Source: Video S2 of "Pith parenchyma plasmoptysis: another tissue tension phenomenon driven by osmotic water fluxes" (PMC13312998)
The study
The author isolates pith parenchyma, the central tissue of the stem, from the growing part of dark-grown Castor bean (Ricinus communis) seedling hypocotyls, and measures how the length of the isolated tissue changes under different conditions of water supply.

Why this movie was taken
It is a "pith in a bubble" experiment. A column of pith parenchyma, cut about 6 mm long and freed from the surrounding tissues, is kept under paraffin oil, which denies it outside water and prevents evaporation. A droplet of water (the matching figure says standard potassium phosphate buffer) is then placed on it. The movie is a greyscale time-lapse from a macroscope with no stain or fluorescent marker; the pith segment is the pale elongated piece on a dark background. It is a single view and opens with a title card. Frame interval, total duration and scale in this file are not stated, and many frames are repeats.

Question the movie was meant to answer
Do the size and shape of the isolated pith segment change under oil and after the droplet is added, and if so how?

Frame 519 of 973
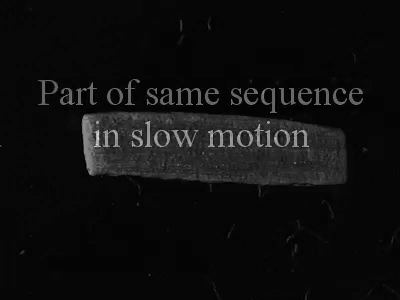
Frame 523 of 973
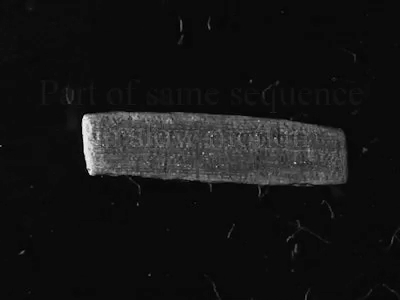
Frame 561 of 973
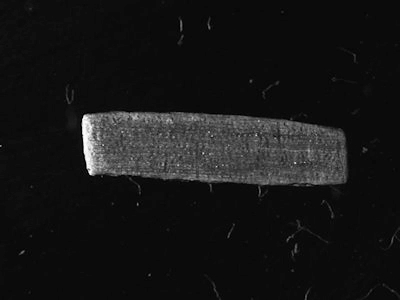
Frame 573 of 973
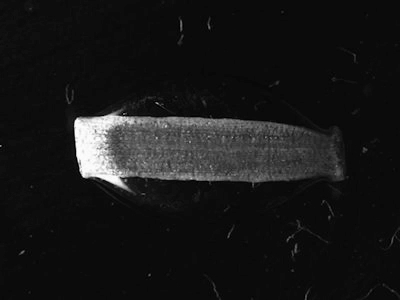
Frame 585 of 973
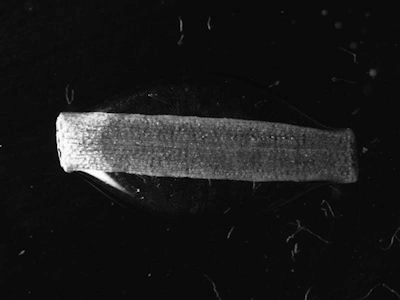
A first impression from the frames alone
Most of the extension occurs within one or two picture intervals, which is very fast for a tissue over a millimetre thick. Seen: no extension under oil, about 2% at first wetting (partly sliding), about 10% by the next distinct picture, and a peak near 15% shortly after. If the 80 minutes are spread evenly, one interval is well under a minute. Established: water moving cell to cell through thick parenchyma usually equilibrates more slowly. Inference: water may enter quickly through cut walls or intercellular spaces, or a swollen outer sleeve may stretch a core that is not yet wetted. In the second case the core would be under transient tension.

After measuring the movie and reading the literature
Pith column stretches within a minute of wetting
In the one filmed column, about three quarters of the lengthening caused by a water droplet is over by the second picture after wetting, which is roughly what ordinary inward water movement predicts; how deep the water had gone was not seen.

The tests that would settle the mechanism (dye depth, sections, different diameters, video-rate filming) cannot be run on these movies. What follows rests on one filmed droplet event, 1 of 1.

Seen. The column measured 266.4 px under oil, about +2% in the first wet picture, +12% in the next, +15% in the third and +16% at the peak. Debris does not move. The droplet lenses the wet interior, but both ends protrude during the rise, so end-to-end length is sound. The observation is confirmed, with slightly larger steps than the reader gave.

Between the first two wet pictures the wet halves stretched about 14 and 16% (39 of 40 and 47 of 52 points). I first read the protruding tips as rigid; a denser test with synthetic stretch contradicts this. The left tip stretched about 9%, less than the interior, and the right tip cannot be measured. The tips therefore give no support for slow water travel.

Timing is inferred: about 37 s per picture if 80 min is evenly spaced; Fig. 3A climbs from 102.5 to 115.5% in one minute.

Untested: mechanism. If the peak were equilibrium, diffusivity would have to exceed 1e-9 m2/s, over ten times a published soft-tissue value. But the peak is cut short by rupture. The paper's gentler osmotic steps imply 0.3-1.1e-10 m2/s and, extrapolated, a 33-39% swelling without rupture. A diffusivity of 1e-10 then predicts 6-10% at 37 s and 9-14% at 74 s, near the 12% seen; 5e-11 predicts too little. So ordinary transport can roughly explain the speed, and would imply that outer tissue stretches a less hydrated core. A fast intercellular route fits too: the droplet rise beats immersion and the left tip stretched. I cannot choose firmly, so the reader's two explanations both remain open. Their premise that the rise is too fast is weakened: by the poroelastic limit the author cites, it is not.

Controls agree that outside water is needed: S3, and 8 replicates in Fig. 4B without source tissue, show no fast rise.

The paper plots this rise in Fig. 3A (4 replicates) and 3B (one specimen) and says it began immediately. All four figures were opened. Nearest paper is the source itself; what remains new is a local strain map from one specimen and a rough diffusion comparison. The paper's 'two orders of magnitude' is loose for this rise (33-67 times) without altering its conclusion.

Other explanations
(a) Fast route through intercellular spaces or cut surfaces, whole section wet within a minute: about 0.35. For: if the peak is equilibrium, D must be about 1.3-2.5e-9 m2/s at 37 s, over ten times the published value; the droplet rise (13 points in one minute, Fig. 3A) beats immersion (about 7 in the first minute, Fig. 2A; about 6 in Fig. 1C); the left protruding tip also stretched. Against: slow Fig. 3C steps. In the view, both end faces lie outside the droplet during the rise, which makes entry there less likely, but a thin water film is not excluded. 
(b) Mechanical pull by the droplet: 0.05. Against: similar rise in bulk water (Figs 1C, 2A); later contraction inside the droplet. 
(c) Droplet optics as main cause: 0.03. Ends are seen outside the droplet and the lens shortens the image. 
(d) Uneven picture timing changes the conclusion: 0.07. Fig. 3A independently places the rise within 2-4 min.

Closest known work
Nearest: PMC13312998 (source, opened): same rise plotted and attributed to osmotic water uptake. Left as new: only the local strain map in one specimen and the comparison with a diffusion estimate. 
PMC12054841 (opened in passages): tissue poroelastic diffusivity about 1e-10 m2/s, swelling time growing with distance squared; leaves, not pith. 
PMC6309734 (opened in passages): applies the 1.6 s/mm2 limit to 1 mm styles; by it the pith rise is not too fast for water movement. 
PMC6210020 (opened in passages): single maize midrib parenchyma cells, exchange half-time around 1 s. 
Peters and Tomos 2000 (cited by source, not opened): water-driven expansion of sunflower inner tissues.

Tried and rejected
Rejected after a control: 'unwetted tips ride as rigid pieces'. Few-point tracking suggested it, but denser tracking gives 9% in the left tip and an unusable value in the right. Also, what lies under water at the left is uncertain: the bright zone measures 33 px then 35 px while the tip moves 18 px. 
Threshold length at the first wet picture is biased by the dim right tip. Tracking across first wetting (567 to 579) decorrelates (r mostly 0.2-0.4), so no strain is claimed there. End-face shape is not a test of a dished core. The movie does not match the plotted curve: peak about 114% of its first picture against 119.5%, though the Fig. 3A micrographs show the same debris. S3 edge tracking hit its search limit.

